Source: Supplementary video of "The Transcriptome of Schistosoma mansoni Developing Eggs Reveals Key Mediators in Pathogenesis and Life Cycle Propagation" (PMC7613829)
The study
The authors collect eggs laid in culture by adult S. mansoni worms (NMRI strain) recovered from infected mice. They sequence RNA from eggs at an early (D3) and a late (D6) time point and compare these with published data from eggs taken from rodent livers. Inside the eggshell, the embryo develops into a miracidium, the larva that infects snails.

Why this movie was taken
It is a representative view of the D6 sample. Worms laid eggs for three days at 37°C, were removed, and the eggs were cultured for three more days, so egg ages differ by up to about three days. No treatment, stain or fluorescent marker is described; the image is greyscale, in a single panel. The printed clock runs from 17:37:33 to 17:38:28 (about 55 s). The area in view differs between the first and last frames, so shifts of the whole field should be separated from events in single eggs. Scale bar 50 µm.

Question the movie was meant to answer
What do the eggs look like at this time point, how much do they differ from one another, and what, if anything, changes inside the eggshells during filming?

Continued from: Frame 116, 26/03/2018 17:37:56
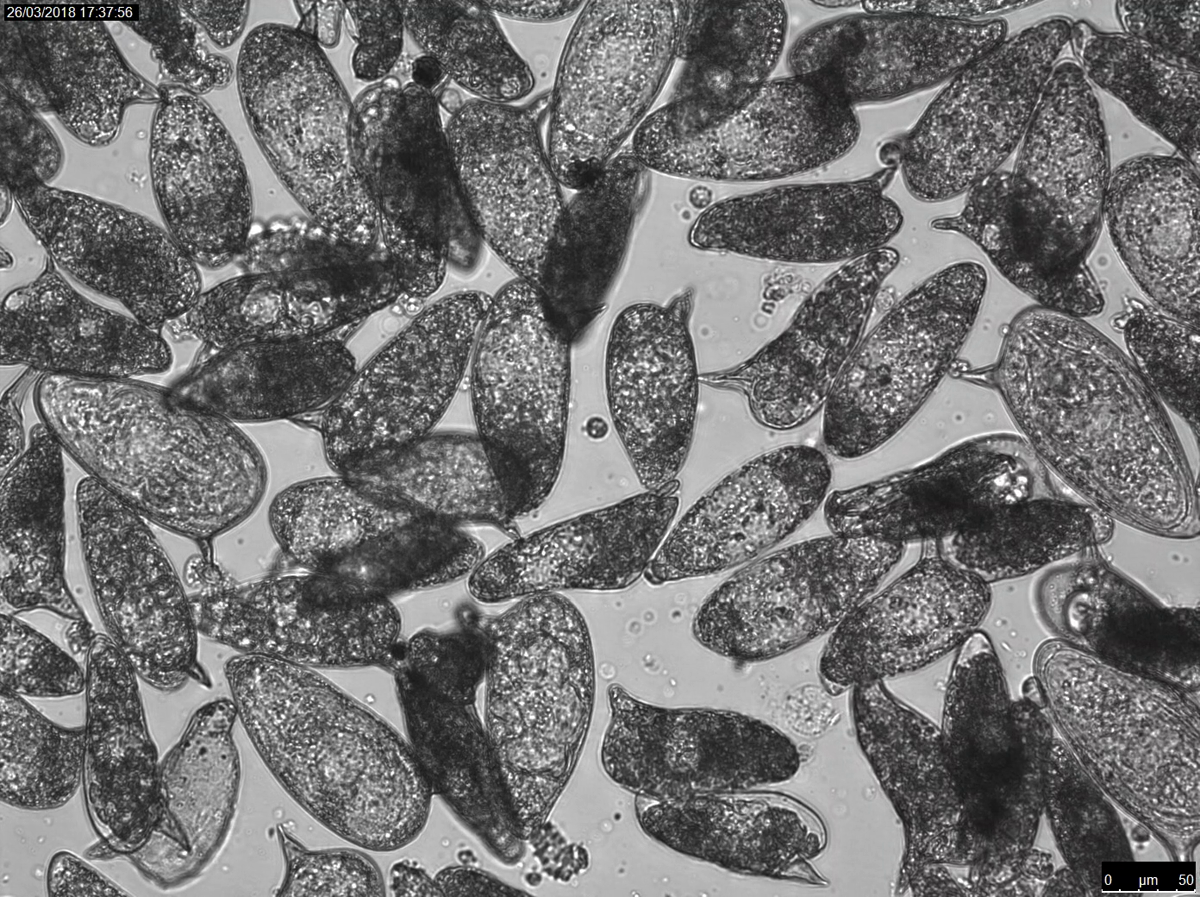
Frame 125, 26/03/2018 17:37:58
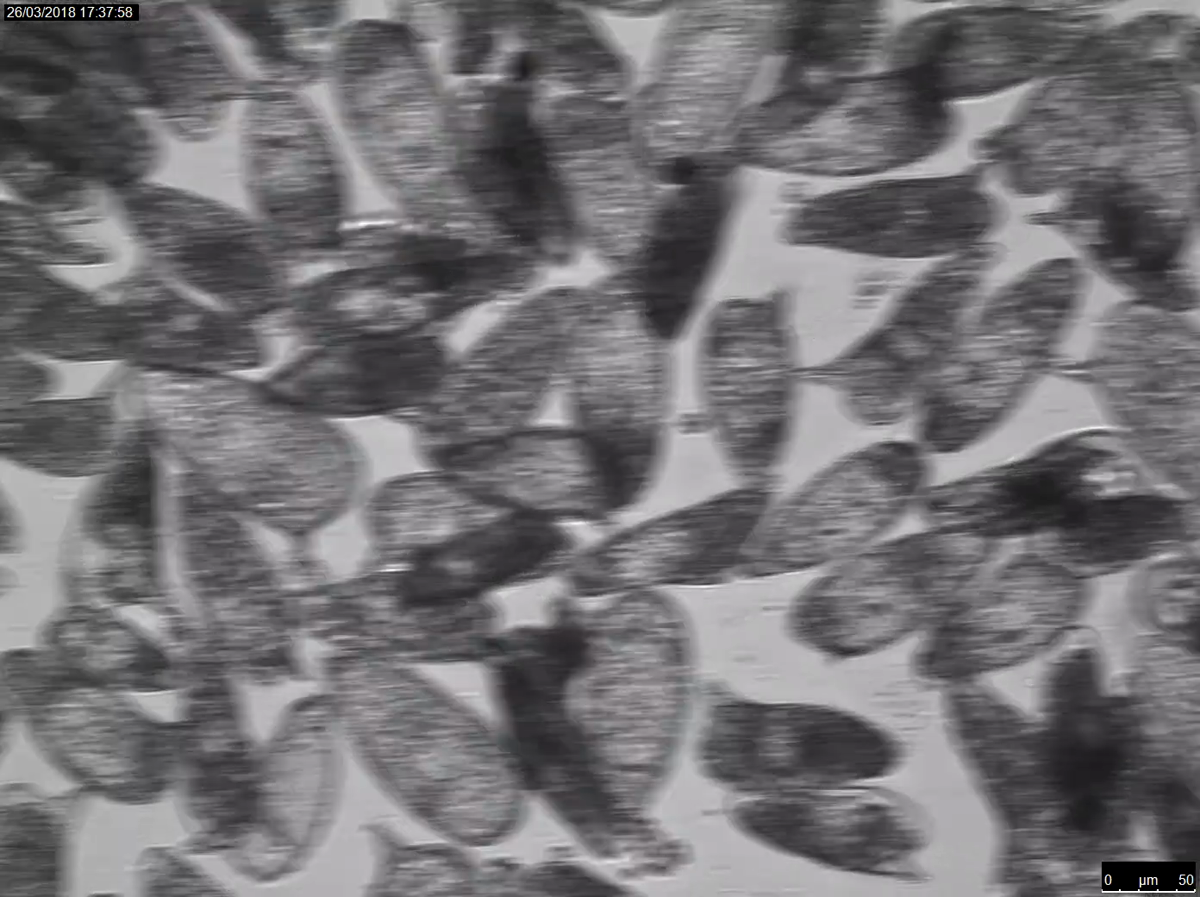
The larva in the broad egg near the left is still moving as this interval opens: for under a second its folded contours keep shifting inside a fixed shell, continuing the bout just seen. The central eggs keep their yolk granules, spine contacts and inner contours in place, and the late-stage eggs farther right stay quiet, so this is one larva's own activity.

The whole culture is then carried sideways, slowly and then faster, over about 52 µm in all, and eggs and loose debris keep their spacing. The streaked texture inside the shells is motion blur, not ciliary beating or granules flowing, and it hides both the envelopes and any continuing movement.

The eggs entering at the left edge are mostly dark and overlapping, with a somewhat paler one lower down. They probably continue the same mixture of yolk-rich and more advanced embryos, but they cannot be staged until the field settles.

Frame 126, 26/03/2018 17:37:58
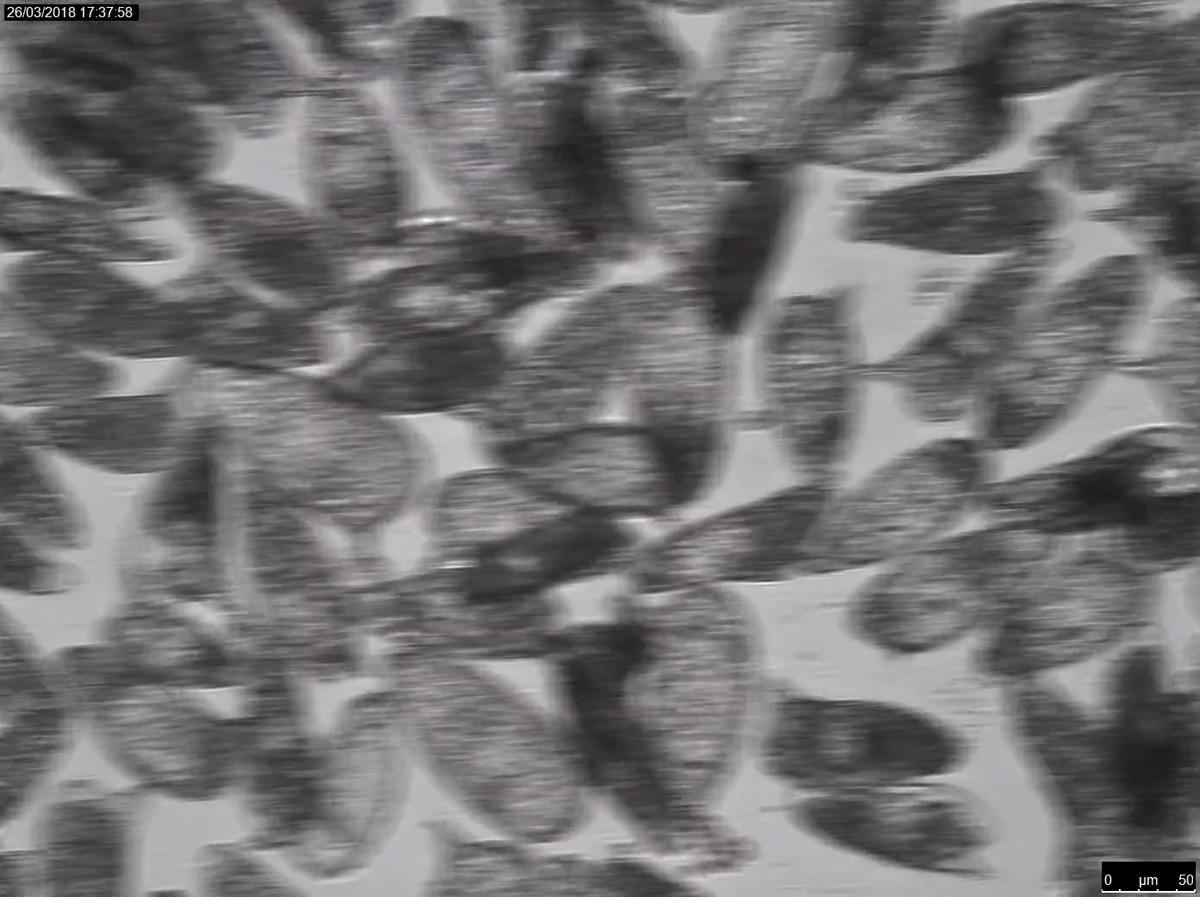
The stage carries the whole culture about 33 µm sideways in a fifth of a second, roughly a quarter of a mature egg's length, and the central eggs keep their spacing and the spine contact between neighbours. Blur hides yolk granules and envelopes, so the larva that was moving just before could still be active, and a contraction or flame-cell beat could not be detected; this interval says nothing about motility or viability.

The coarse difference between eggs survives the blur. Several eggs lying alone in clear medium, such as the pair below the centre-right group, stay dark across most of their width, so their darkness comes from dense contents rather than from overlap. Retained yolk is the likely reason, in young or arrested embryos, though degenerating contents could look similar. The eggs now entering at the left edge are also mostly dark, but cannot be staged yet.

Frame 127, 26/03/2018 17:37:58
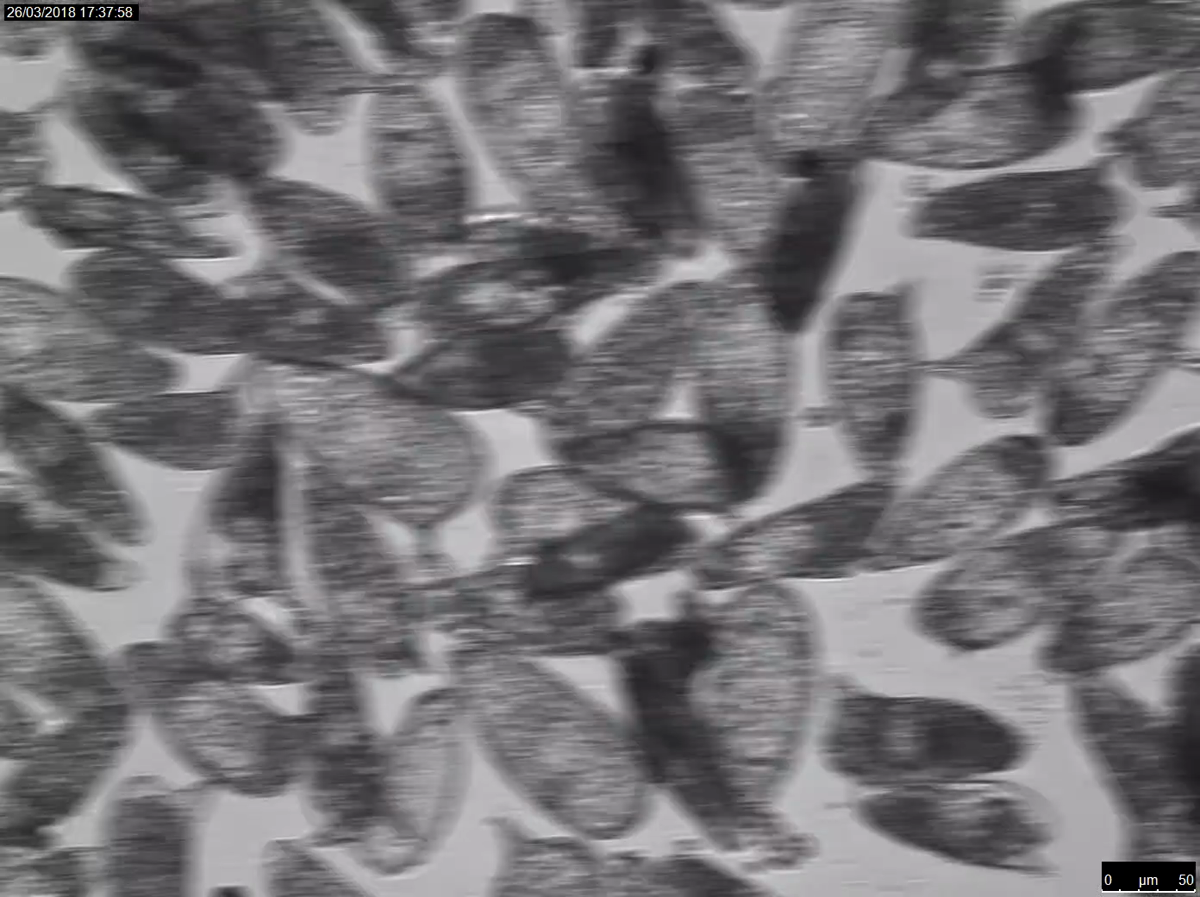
The stage carries the culture sideways by roughly another 34 µm, and the central eggs keep their spacing, spine contacts and coarse light-dark pattern. The streaks across their contents are motion blur, so larval contractions or flame-cell beating would be missed again.

The shift brings more of the left-edge eggs into view, and they are less uniformly dark than I suggested. One in the upper half is fairly broad and evenly pale-granular, and another lower down is also paler. In both, yolk has probably been partly used or displaced by a growing embryo, although no larval body or envelope can be resolved. Two narrow eggs between them stay dark, as expected if dense vitelline material persists in young or arrested embryos. Neighbouring eggs in this newly exposed area therefore differ as much as those in the centre, so the mixture of stages is not confined to one patch of the dish.

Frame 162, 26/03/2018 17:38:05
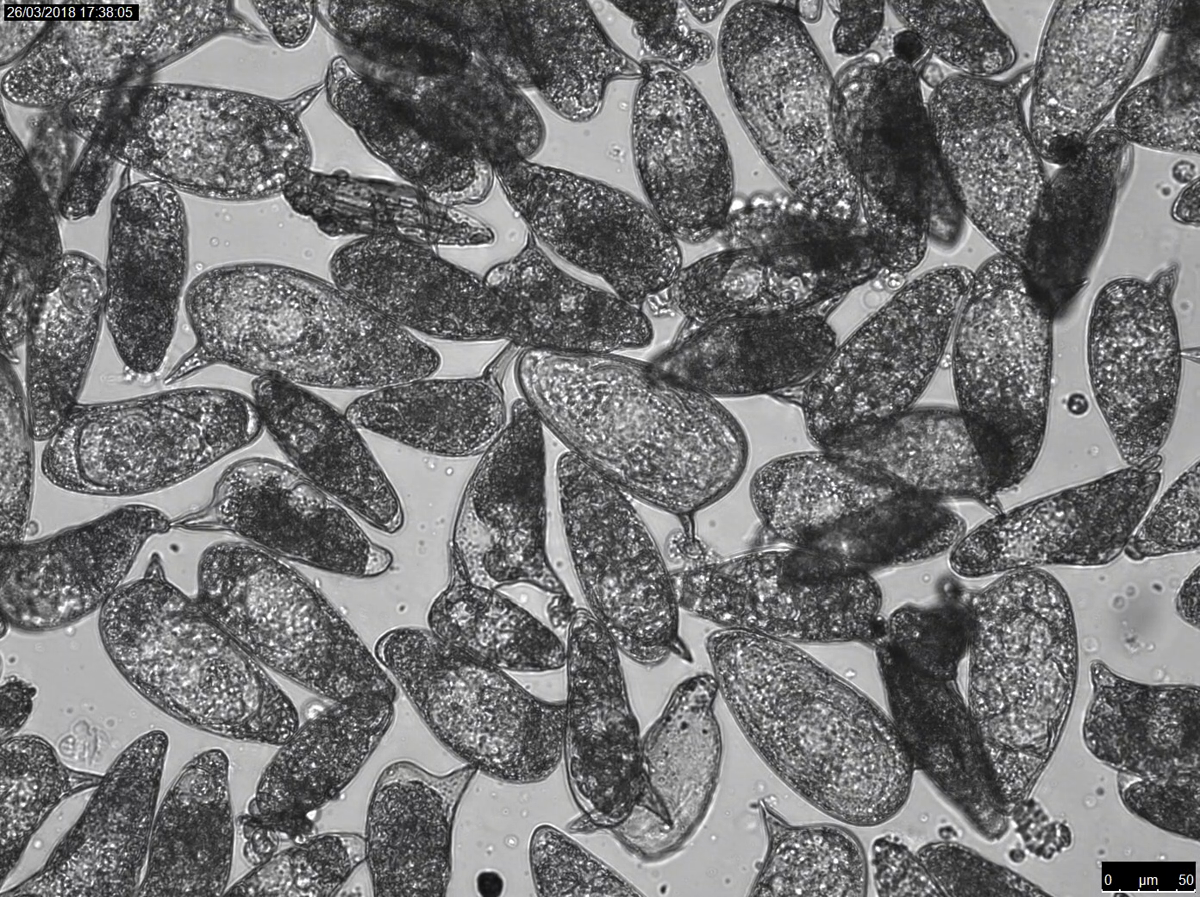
Three larvae move once the culture settles. The broad late-stage egg, now central, rearranges its folds near 17:38:01 and again near 17:38:03, mostly toward the rounded end beside the spine. The broad, pale egg with the clear centre, formerly at lower left and now at lower right, moves near 17:38:01 and 17:38:04. The third is an egg farther left whose curved boundary is set in from one pole: its contents shift for about half a second near 17:38:04 inside that boundary, so the boundary surrounds a living embryo, probably as an envelope. A pale egg near the top also twitches briefly in one small spot. Other eggs, equally sharp, do not change.

The upper pale egg, with a rounded clearer centre surrounded by granules, stays still; it is probably a younger embryo growing among remaining yolk.

One narrow dark egg has contents pulled away from its shell, leaving clear ends, so degeneration is likely. A lengthwise-creased shell is probably failed too, as is a nearly clear egg whose loose granules jiggle without pause, more like Brownian motion in fluid than muscle.

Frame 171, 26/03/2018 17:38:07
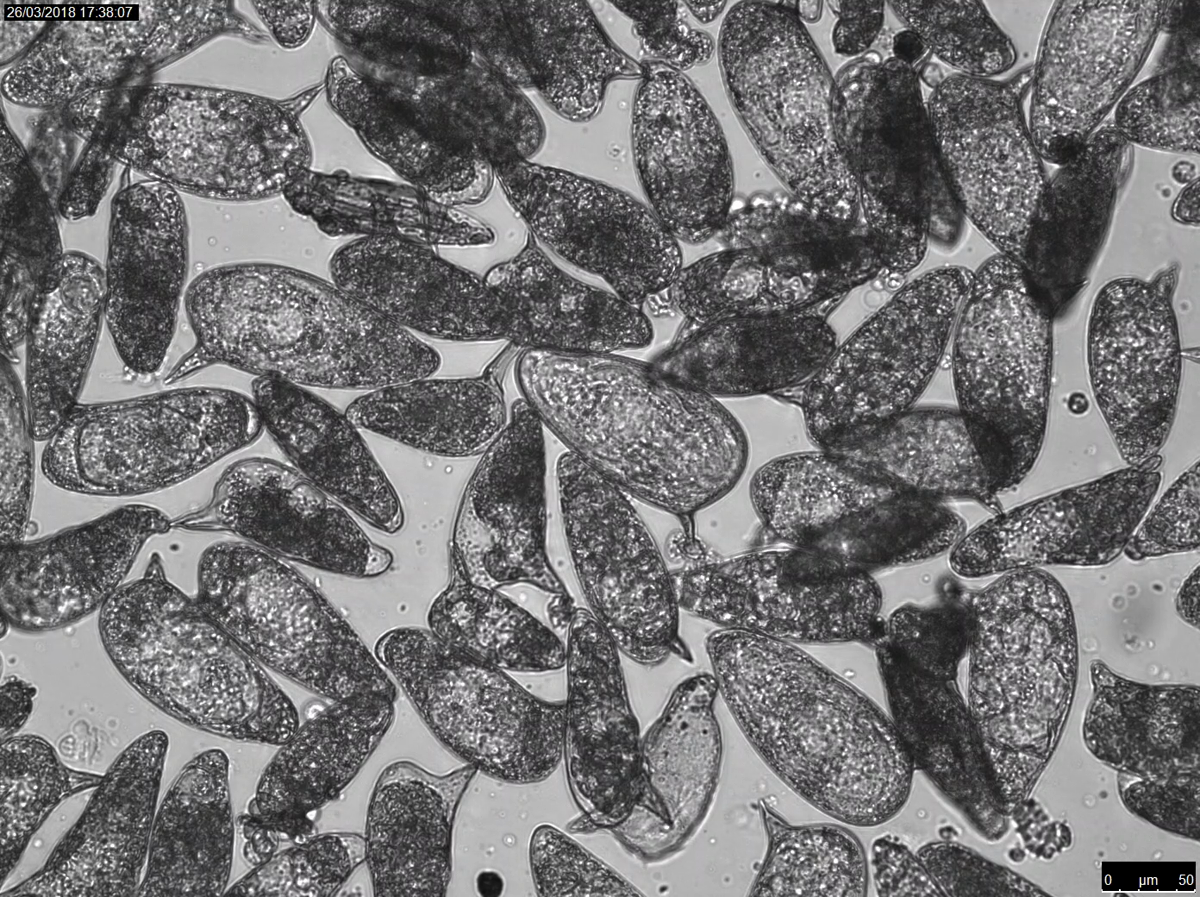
Several larvae adjust their position over these two seconds, with the culture still and in steady focus. The broad central larva shifts its folds slightly, most at the end. The pale egg with the clear centre moves in the last half second. In the egg with the inset boundary, the contents slowly readjust after their earlier shift, as a body might relax after a twitch. A bent egg, partly in view at the upper left corner, rearranges for under a second near 17:38:06. The eggs between them do not change at all, so these are separate larvae, probably using body-wall muscle.

The steady view strengthens the case for failed eggs just below the central one. In the distorted egg, dense material has drawn away from one side of the shell, leaving a clear space where small droplets jiggle freely, and an egg farther down has contents withdrawn from its spined end. A healthy growing embryo would be expected to fill its shell, so these have probably degenerated. Granules in the nearly clear egg also jiggle continually, with no body to move them.

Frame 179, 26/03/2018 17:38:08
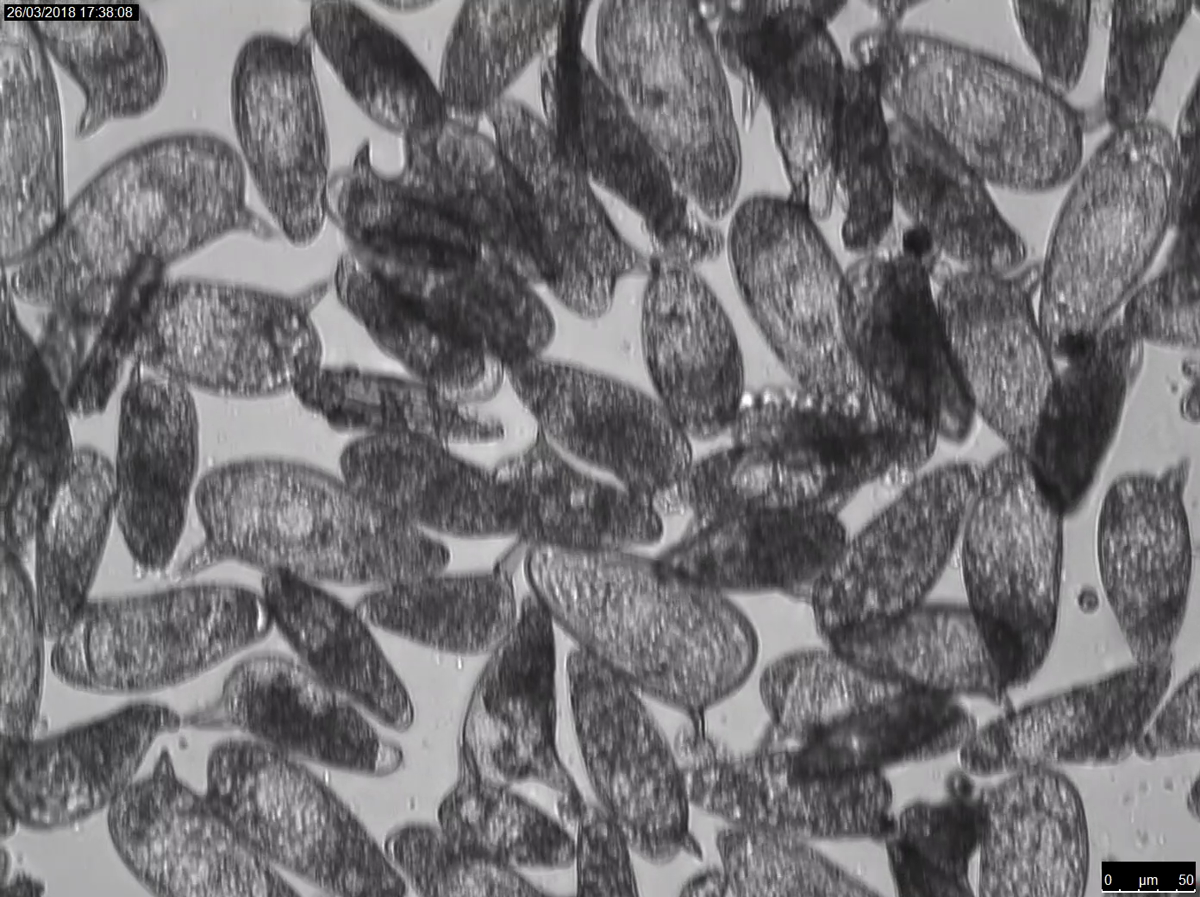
The stage carries the whole culture by roughly 105 µm, most of an egg length, at right angles to the earlier shifts. The broad late-stage egg keeps its outline and its contacts with neighbours, and the withdrawn contents of the distorted egg below it stay in place. The streaks inside the shells are motion blur along the direction of travel, so larvae that were moving just before may still be active unseen.

The newly exposed eggs extend the mixture. Two broad ones, at the top centre and upper right, are pale-granular across most of their width, as expected where a growing embryo has displaced or used yolk. The bent egg at upper left, which stirred just before the shift, also has a paler middle; its unusual shape was probably set at shell formation and has not prevented a living embryo. Narrow dark eggs and a ragged, dark body, perhaps a collapsed egg, lie among them. Early, advanced and probably failed eggs therefore seem intermixed here too, though finer staging must wait until the field settles.

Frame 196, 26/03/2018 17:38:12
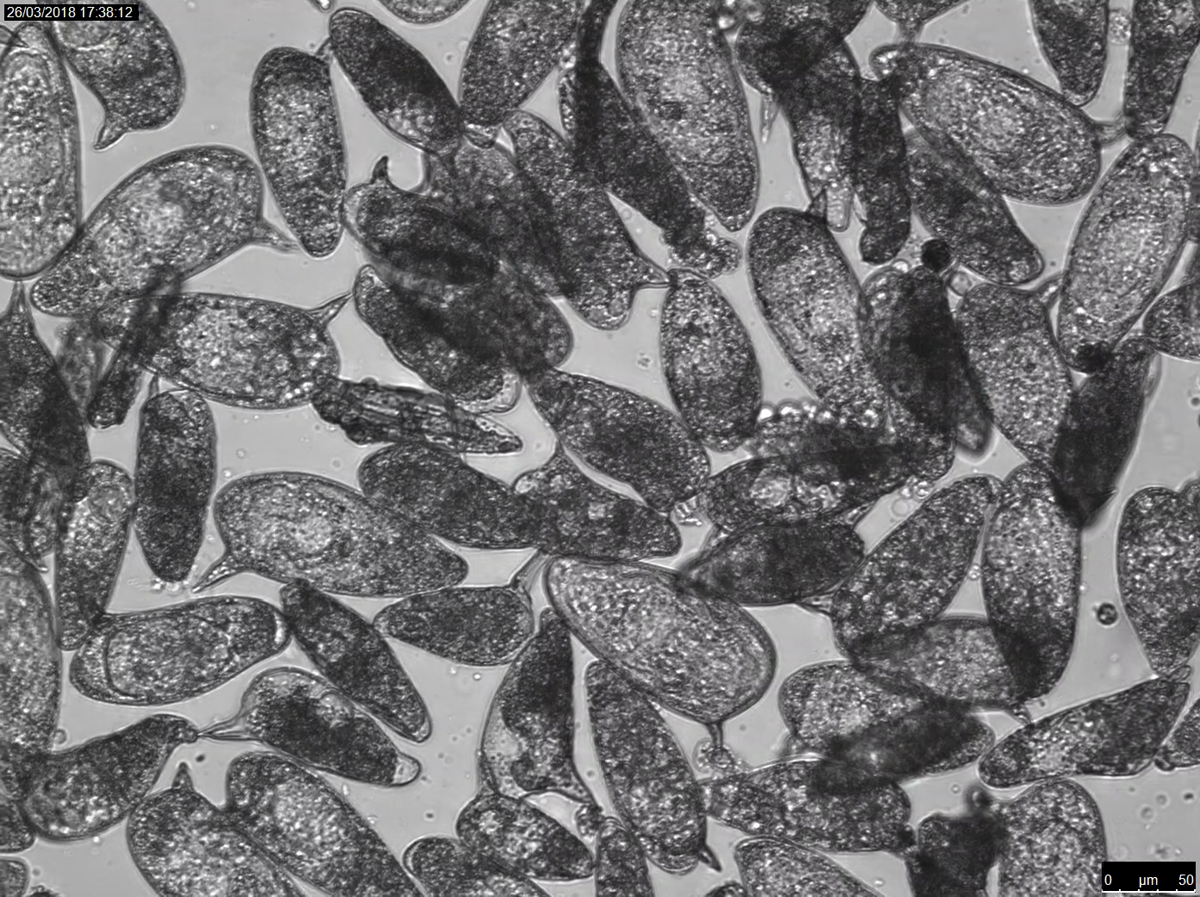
Larvae move in at least two eggs after the stage stops, probably three. The part of the upper-left-edge egg now in view keeps changing inside a fixed shell from about 17:38:09 to 17:38:11. The lower-left egg with an oval inset boundary shifts its contents near 17:38:11, so that boundary encloses a living embryo rather than shrunken remains. The pale middle of the bent egg begins to change as the field starts to drift at the end. The yolk-rich eggs and droplets nearby keep their places.

The sharper view helps staging. The broad pale egg at upper right shows a smooth layer lining its shell and stays still, as does the broad one at top centre; both are probably late embryos or larvae at rest. The upper-left-edge egg has folded contours inside a distinct boundary, consistent with its movement.

The lengthwise-creased shell looks collapsed and largely empty, and a dark egg right of centre bears refractile droplets, probably lipid released from degenerating yolk. Failed eggs thus lie directly among living larvae.

